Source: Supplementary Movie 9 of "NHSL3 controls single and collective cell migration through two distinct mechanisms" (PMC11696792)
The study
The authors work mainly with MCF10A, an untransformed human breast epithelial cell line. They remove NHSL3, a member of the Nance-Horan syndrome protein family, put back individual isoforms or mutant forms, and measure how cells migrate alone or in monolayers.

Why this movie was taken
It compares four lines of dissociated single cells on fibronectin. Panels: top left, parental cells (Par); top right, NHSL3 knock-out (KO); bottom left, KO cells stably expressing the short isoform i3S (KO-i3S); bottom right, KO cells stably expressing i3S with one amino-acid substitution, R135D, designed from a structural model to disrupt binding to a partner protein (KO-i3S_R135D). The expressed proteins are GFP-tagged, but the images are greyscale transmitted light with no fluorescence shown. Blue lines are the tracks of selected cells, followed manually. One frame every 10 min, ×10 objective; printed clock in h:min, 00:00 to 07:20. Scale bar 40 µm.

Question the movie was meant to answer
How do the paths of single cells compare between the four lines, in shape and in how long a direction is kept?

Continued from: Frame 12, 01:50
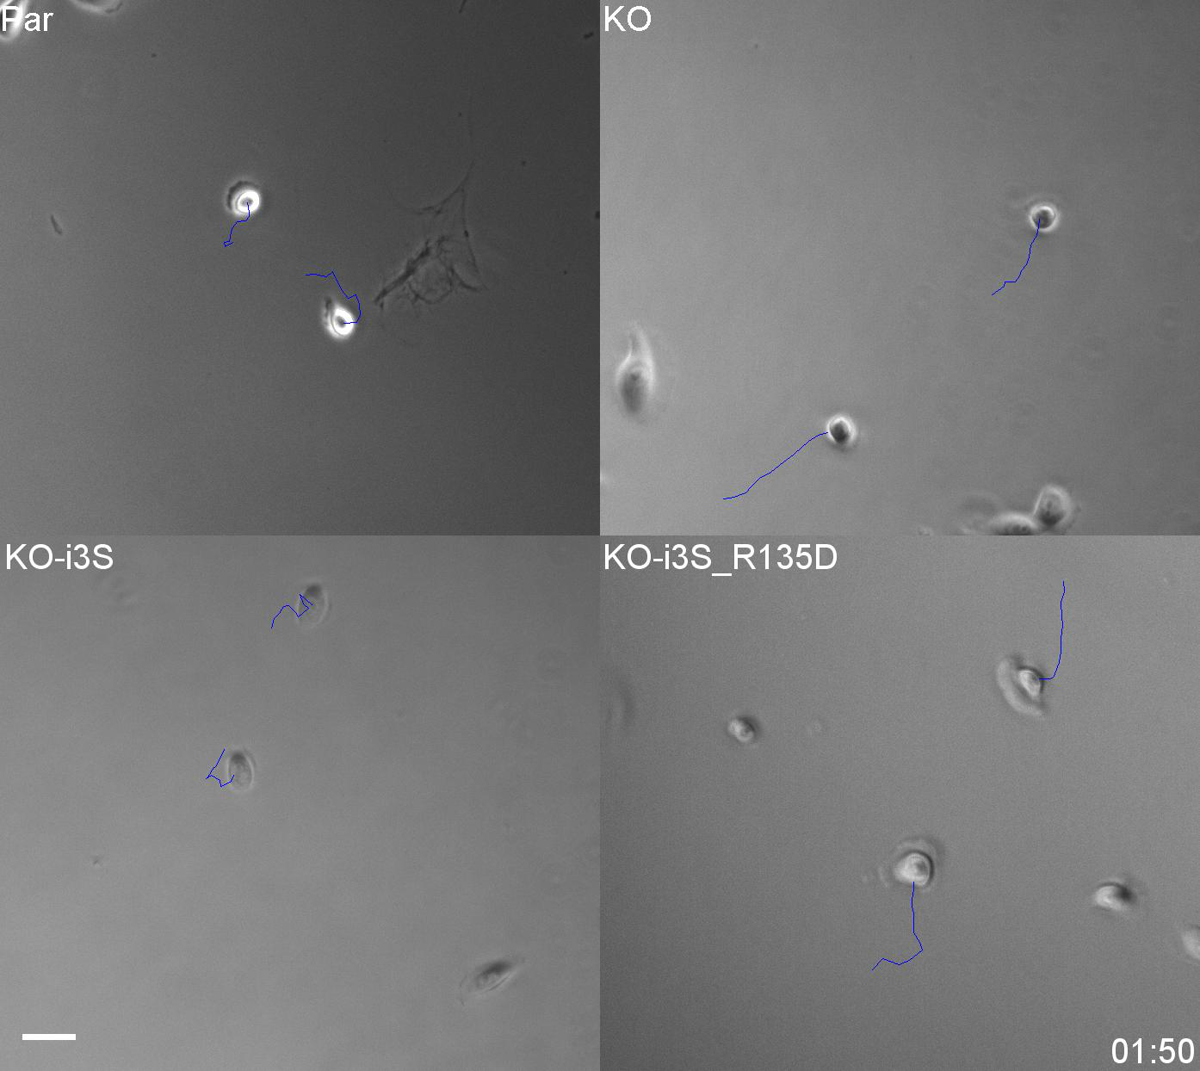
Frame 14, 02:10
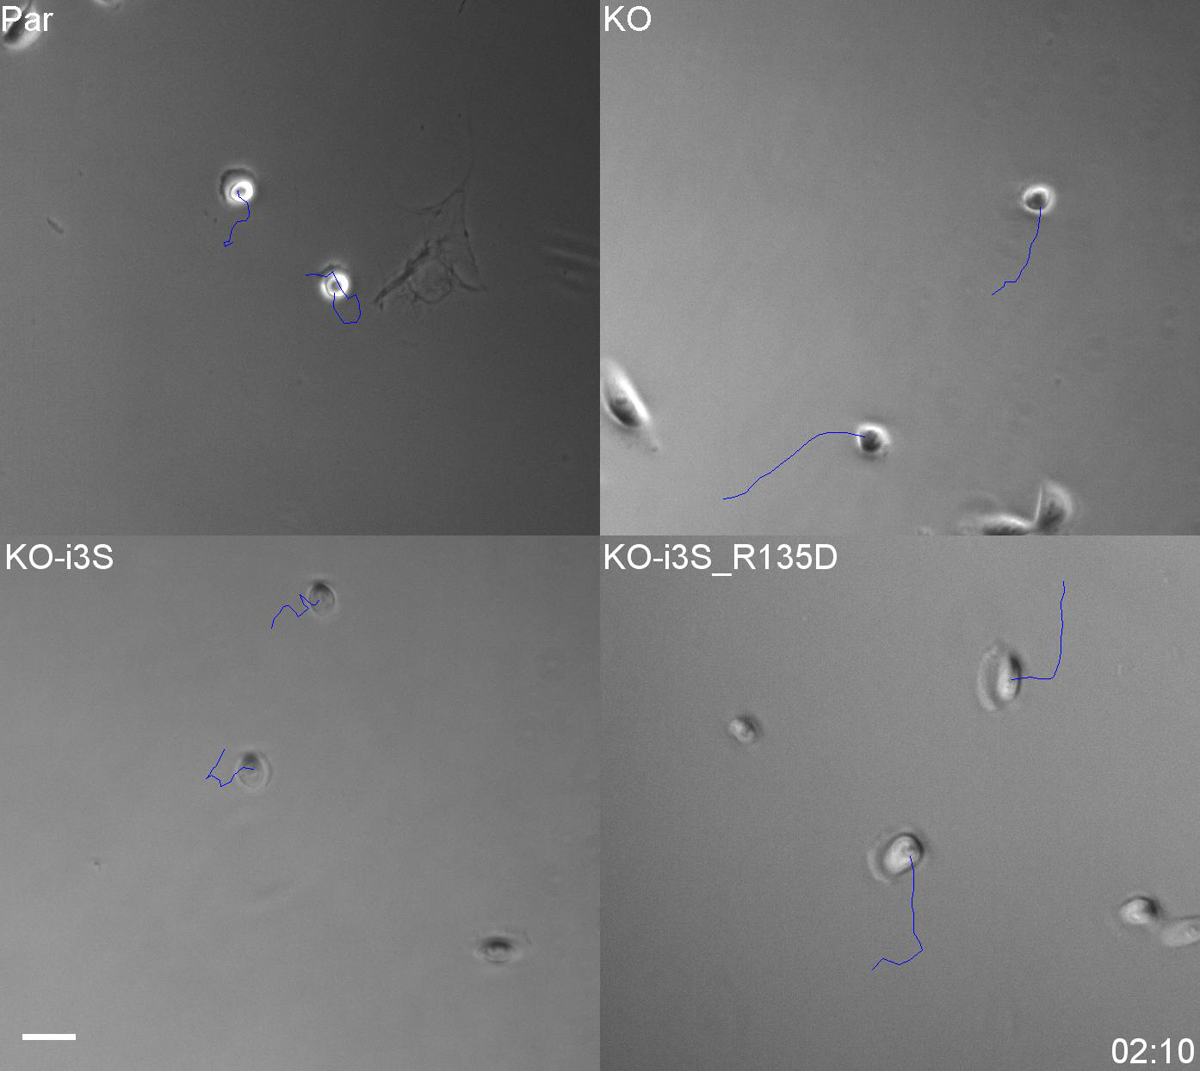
The upper R135D cell now consolidates its turn: its winning lamellipodium stays a broad crescent at the front, and the body follows almost straight for about 21 µm. One dominant actin-rich edge, once chosen, is enough to hold a new heading. The lower R135D cell advances about 19 µm while its sheet shifts toward one flank, and its latest step begins to lean that way.

The right parental cell curves again, travelling about 27 µm and nearly closing a loop with its early path. It gains no further distance from the flattened neighbour, which weakens sustained repulsion as the explanation; a front migrating around its edge would also fit.

The lower knock-out cell covers nearly 30 µm but bends gradually by roughly 45°, so persistence without NHSL3 still allows smooth steering. The upper knock-out cell veers only slightly. The lower i3S cell keeps its recent heading for about 16 µm, whereas the upper one makes little progress, so the hint that i3S shortens persistence rests mainly on that cell.

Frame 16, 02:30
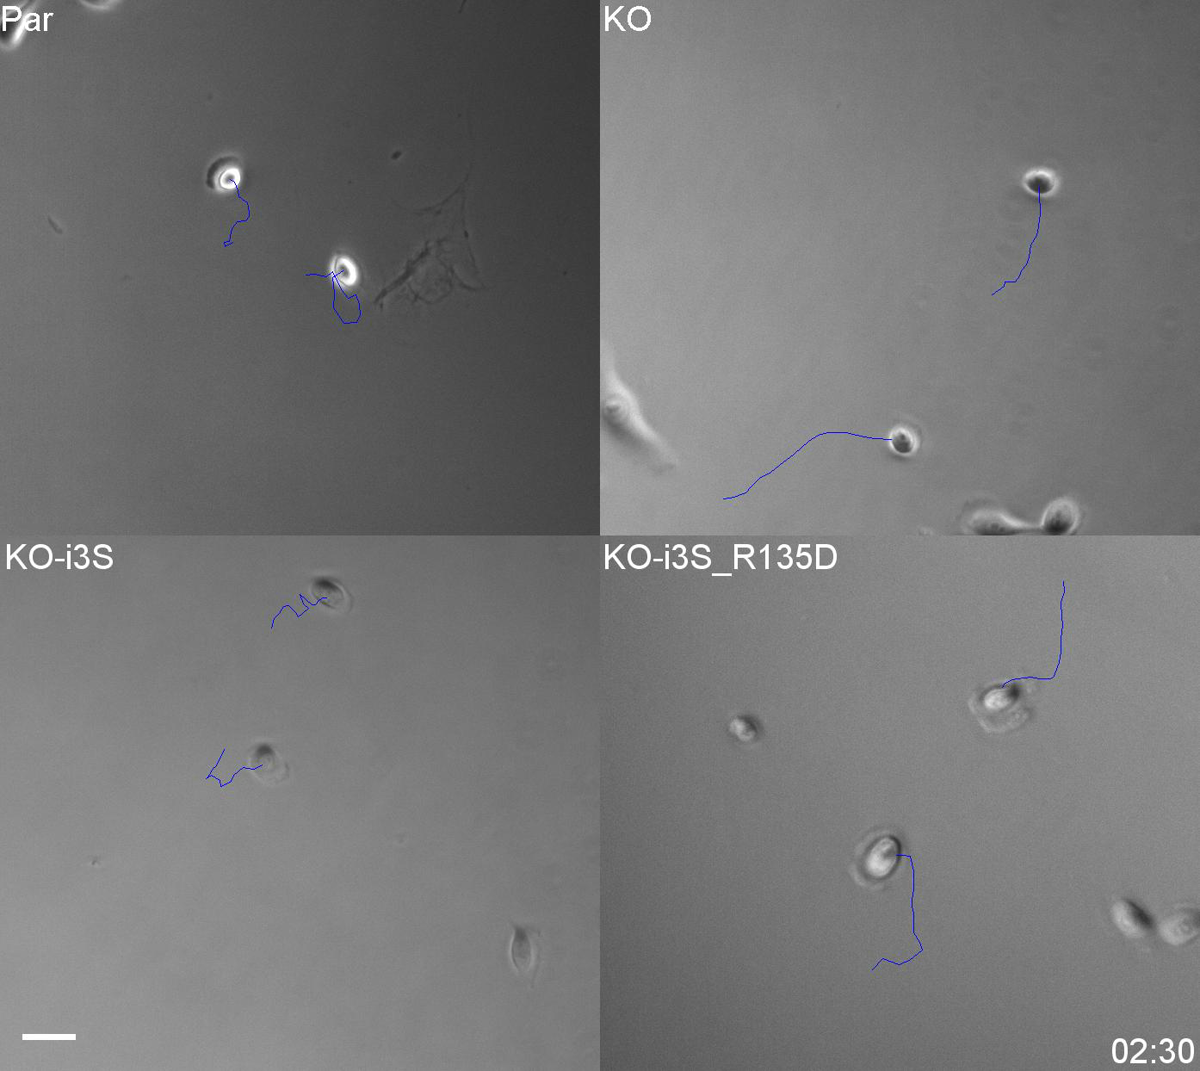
Moving the lamellipodium around the edge now steers both R135D cells. The upper cell's sheet swings from its leading side to the adjacent flank by 02:20, and by 02:30 the body bends toward it, advancing only about 10 µm. Its "consolidated" heading therefore lasted only about 40 min. The lower cell turns nearly at a right angle toward the flank its sheet had already occupied. In both, actin protrusion probably shifts first and traction then pulls the body round.

The right parental cell crosses its own track, loses its clear sheet and veers toward the flattened neighbour, further weakening the contact-inhibition reading. The left parental cell follows its front for about 13 µm.

Both tracked knock-out cells remain straight, covering about 12 and 23 µm, the strongest persistence so far. Both i3S cells creep forward without sharp turns, so i3S is not constantly destabilising the front. One touching knock-out cell rounds up but stays linked by a thin bridge.

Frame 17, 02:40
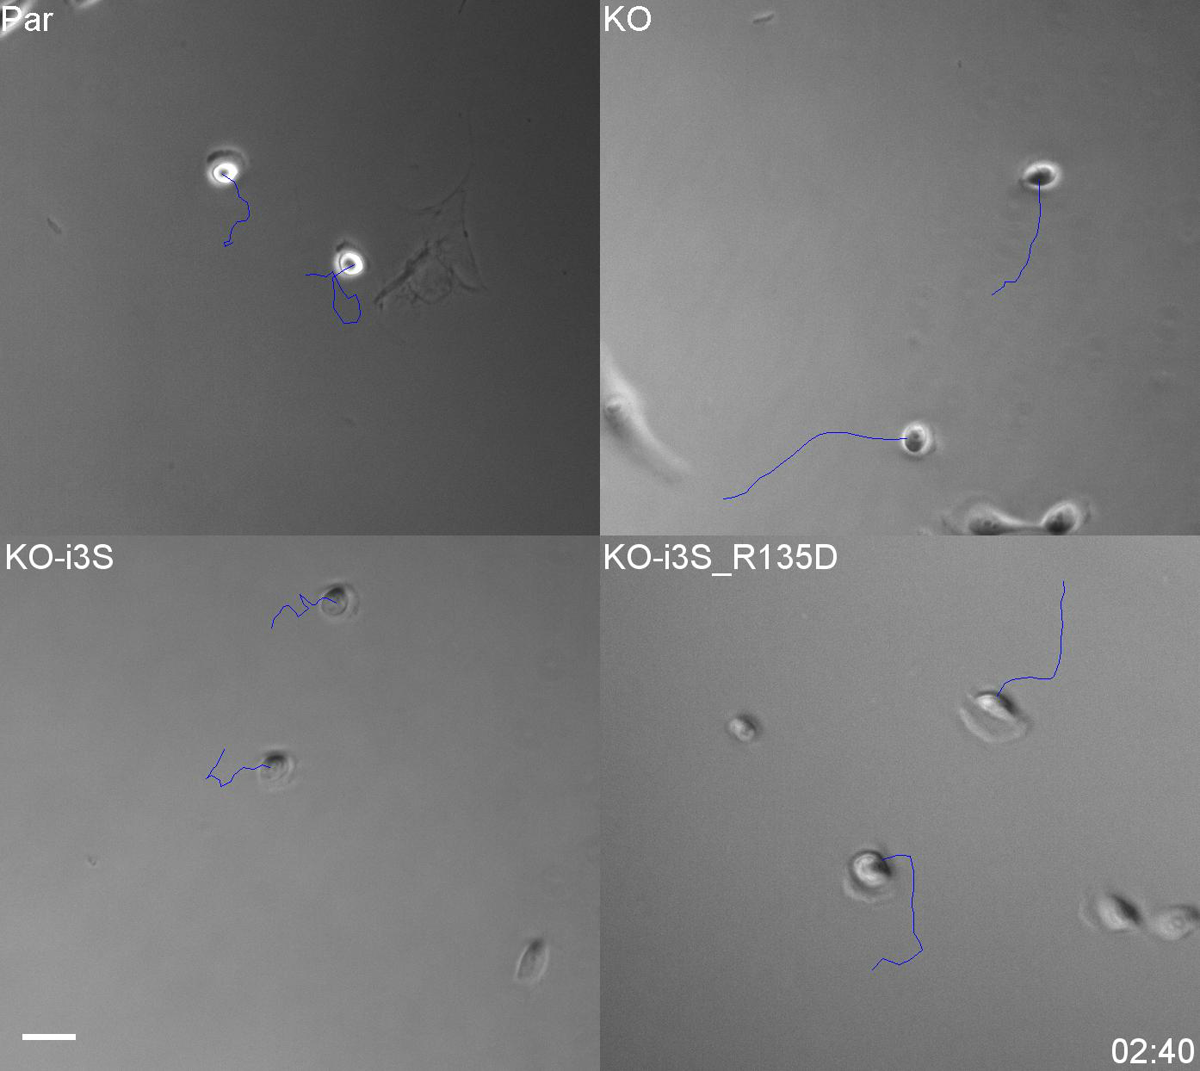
The upper R135D cell has rebuilt its front into one continuous lamellipodium. The ragged sheet of 10 min ago is now a smooth, wide crescent, with the body flattened crosswise behind it, probably because actin assembly has become more even along that edge. The body moves about 8 µm toward the sheet, so the turn continues. The lower R135D cell's sheet again moves around the edge, and its body advances about 11 µm with only a slight bend so far; if protrusion leads as before, the path should curve further.

The right parental cell regains a thin sheet away from the flattened neighbour, yet its body moves about 8 µm closer, so body and front are briefly uncoupled. Both knock-out cells stay straight, covering roughly 6 and 12 µm. Both i3S cells again hold course for about 9 µm, further weakening the idea that i3S constantly shortens persistence. The bridged knock-out cells remain connected.

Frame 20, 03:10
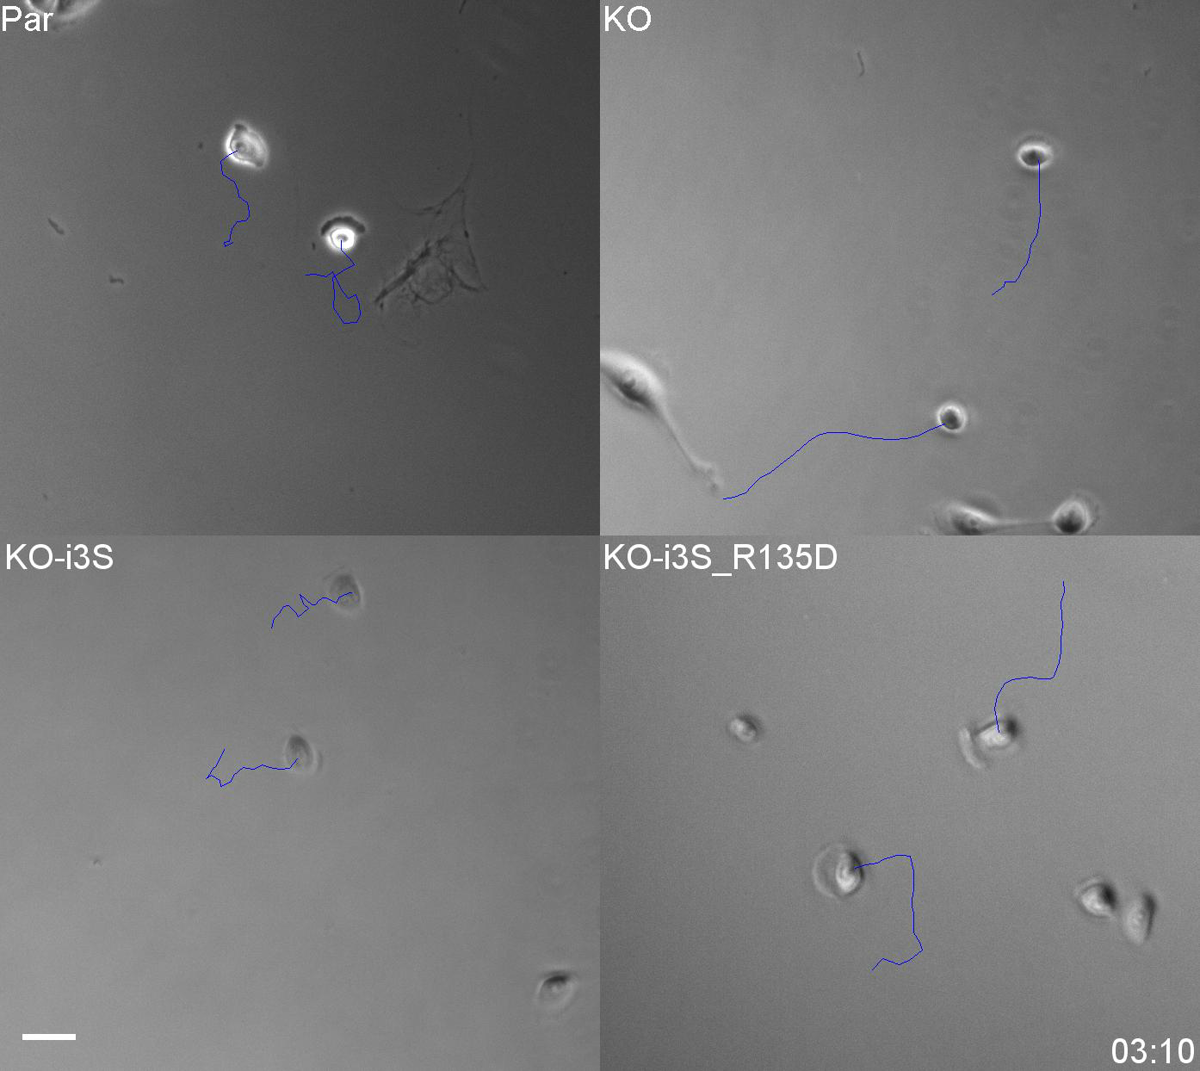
The lower R135D cell averages out a wandering front. Its sheet shifts from one flank to the other and back, then broadens across the leading side, while the body travels roughly 22 µm nearly straight, so the further curve I expected did not come. The upper R135D cell's even crescent was short-lived: it shrinks, regrows on one flank, then gives way to a lobe on the opposite flank, yet the body still advances almost 30 µm on a gently bending course. Traction probably integrates these swings.

The right parental cell recouples body to front, moving about 20 µm behind an enlarging sheet and away from its flattened neighbour. The left one follows its sheet sideways, then loses its bright dome and becomes broader and angular, consistent with spreading.

Both tracked knock-out cells keep their courses, about 15 and 30 µm, the lower bending gently. The bridged pair pulls apart, stretching the tether. Both i3S cells again advance without reversing, about 11 and 20 µm, so the early zigzags increasingly look like an unstable phase rather than a constant property of i3S.

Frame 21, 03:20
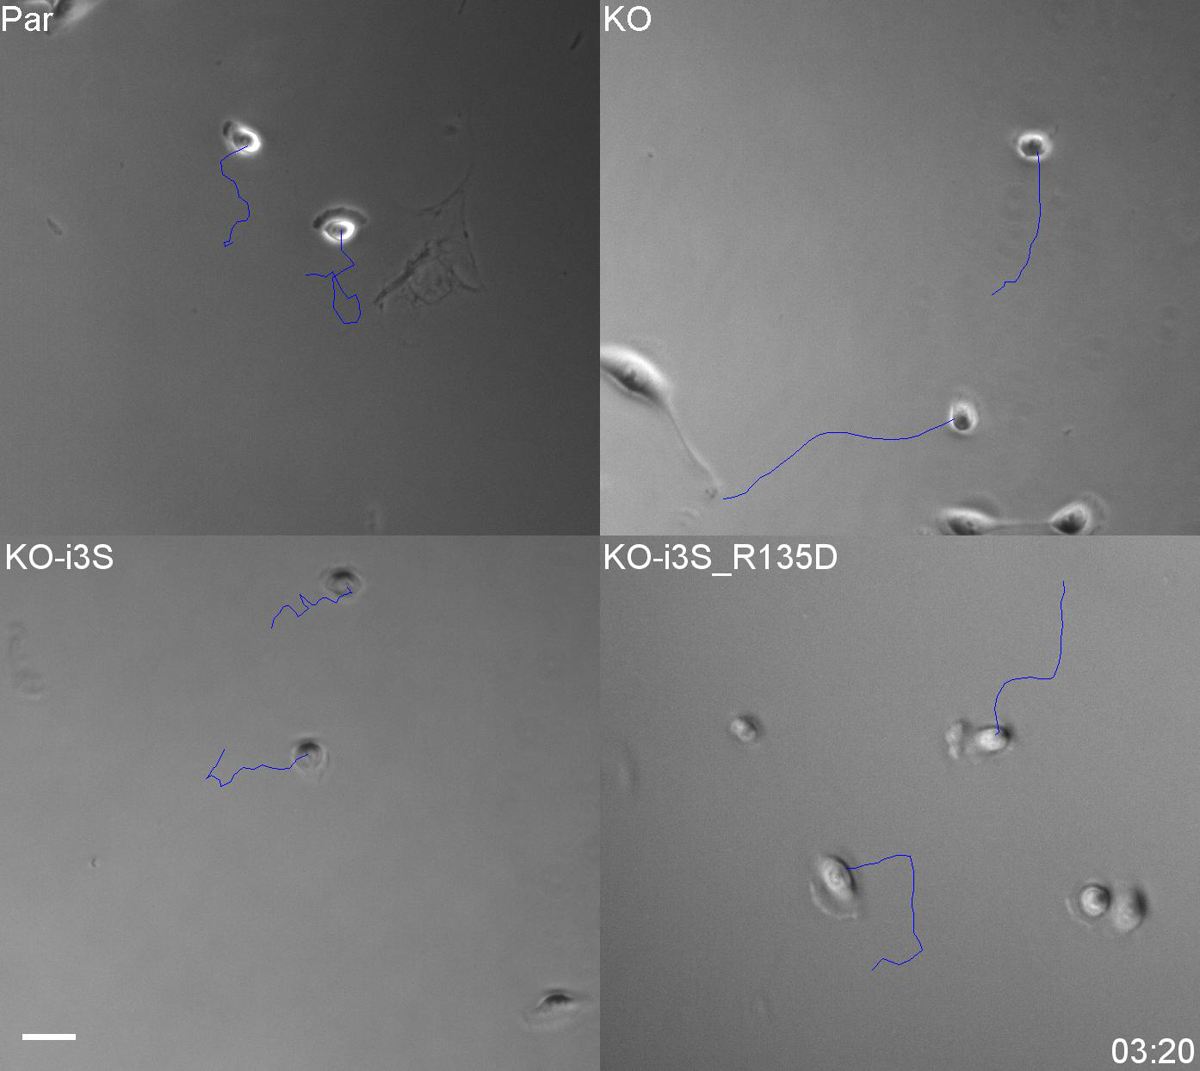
The parental cells now show a front being rebuilt and a front paying off. The left cell, broad and angular 10 min ago, is again more compact, with a bright thick body on one side and a small thin sheet on the opposite flank. Its latest step of about 10 µm was away from that sheet, so body and front are briefly uncoupled, and what I read as lasting spreading was transient, probably a pause before repolarising. The right cell's sheet widens into a smooth crescent and the body follows it straight for about 7 µm, away from the flattened neighbour.

The upper R135D cell's lobe shrinks and turns ragged while the body edges only about 3–5 µm, so that front may be weakening as traction falls. The lower R135D cell elongates and its sheet swings toward one flank, with a step of about 8–10 µm that starts to lean that way.

The upper i3S cell reorients its long axis and its path hooks back slightly, so its instability is not confined to the early phase; the lower one continues about 6–7 µm. Both knock-out cells stay on course for about 5–8 µm.

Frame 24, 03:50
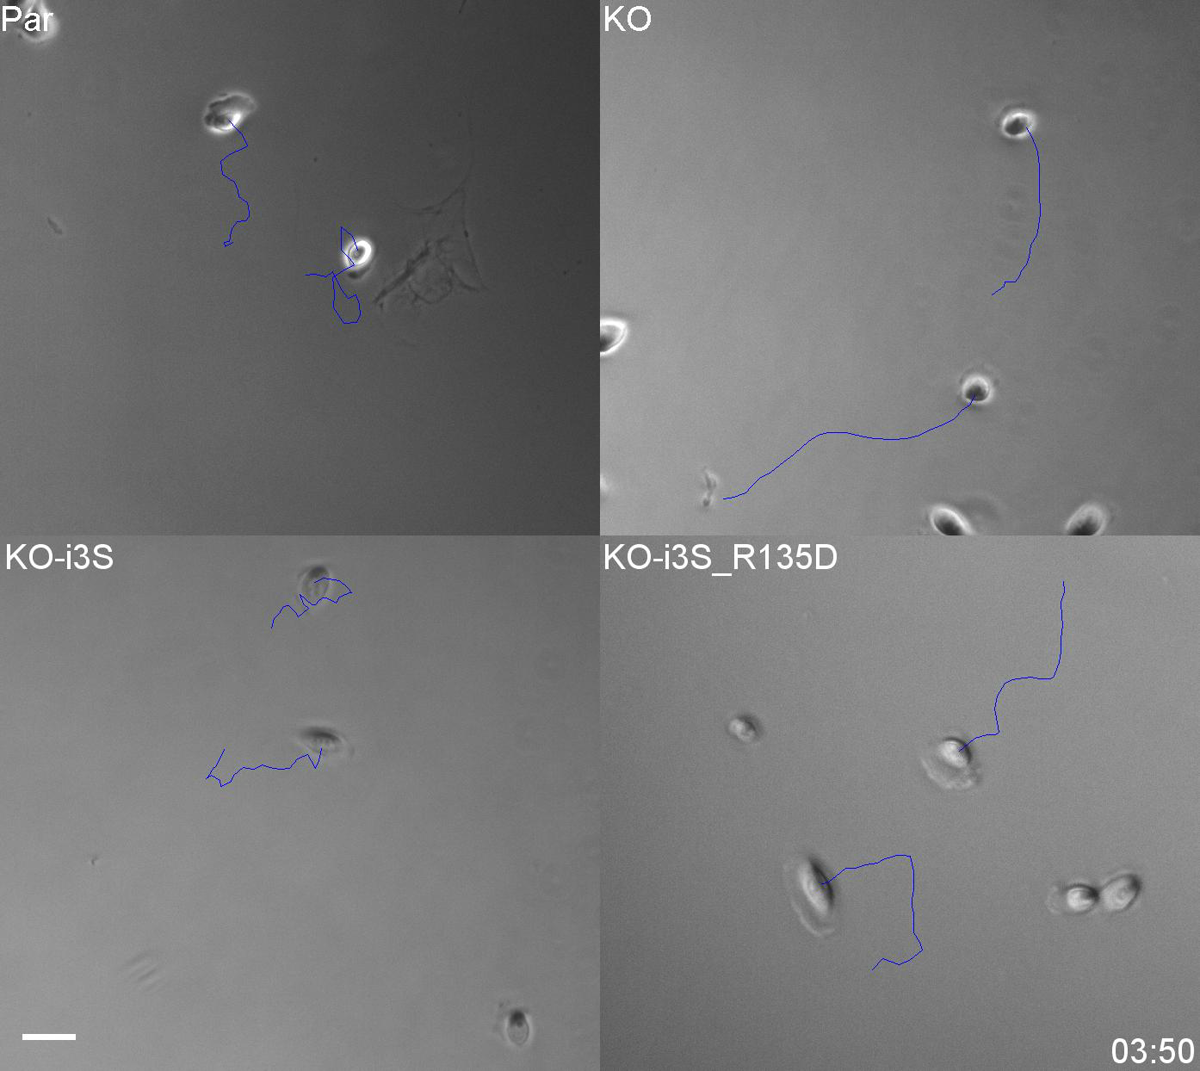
The right parental cell reverses through a brief contest between two fronts. By 03:30 its crescent has given way to thin sheets at opposite flanks; only the one facing the flattened neighbour survives, and it then moves round to the former rear. The body doubles back about 22 µm toward that neighbour, which argues further against lasting repulsion. The left parental cell spreads again, with a broad, thin body from 03:30, yet still advances about 20 µm, so flattening does not stop it.

The upper R135D cell's ragged lobe was not failing, as I suggested; it regrows into a broad crescent and pulls the body about 30 µm through nearly a right angle. The lower one advances about 20 µm, lying crosswise behind its wide front.

Both i3S cells lose their headings: the upper one turns back about 25 µm, and the lower one dips sideways before returning, so neither keeps a dominant edge. The tracked knock-out cells each bend smoothly over about 20 µm.

Among untracked knock-out cells, the bridge between the pair is gone by 03:30. Another's long tail releases by 03:40, leaving a remnant on the substrate as the body becomes compact, probably because contraction overcame its adhesion.

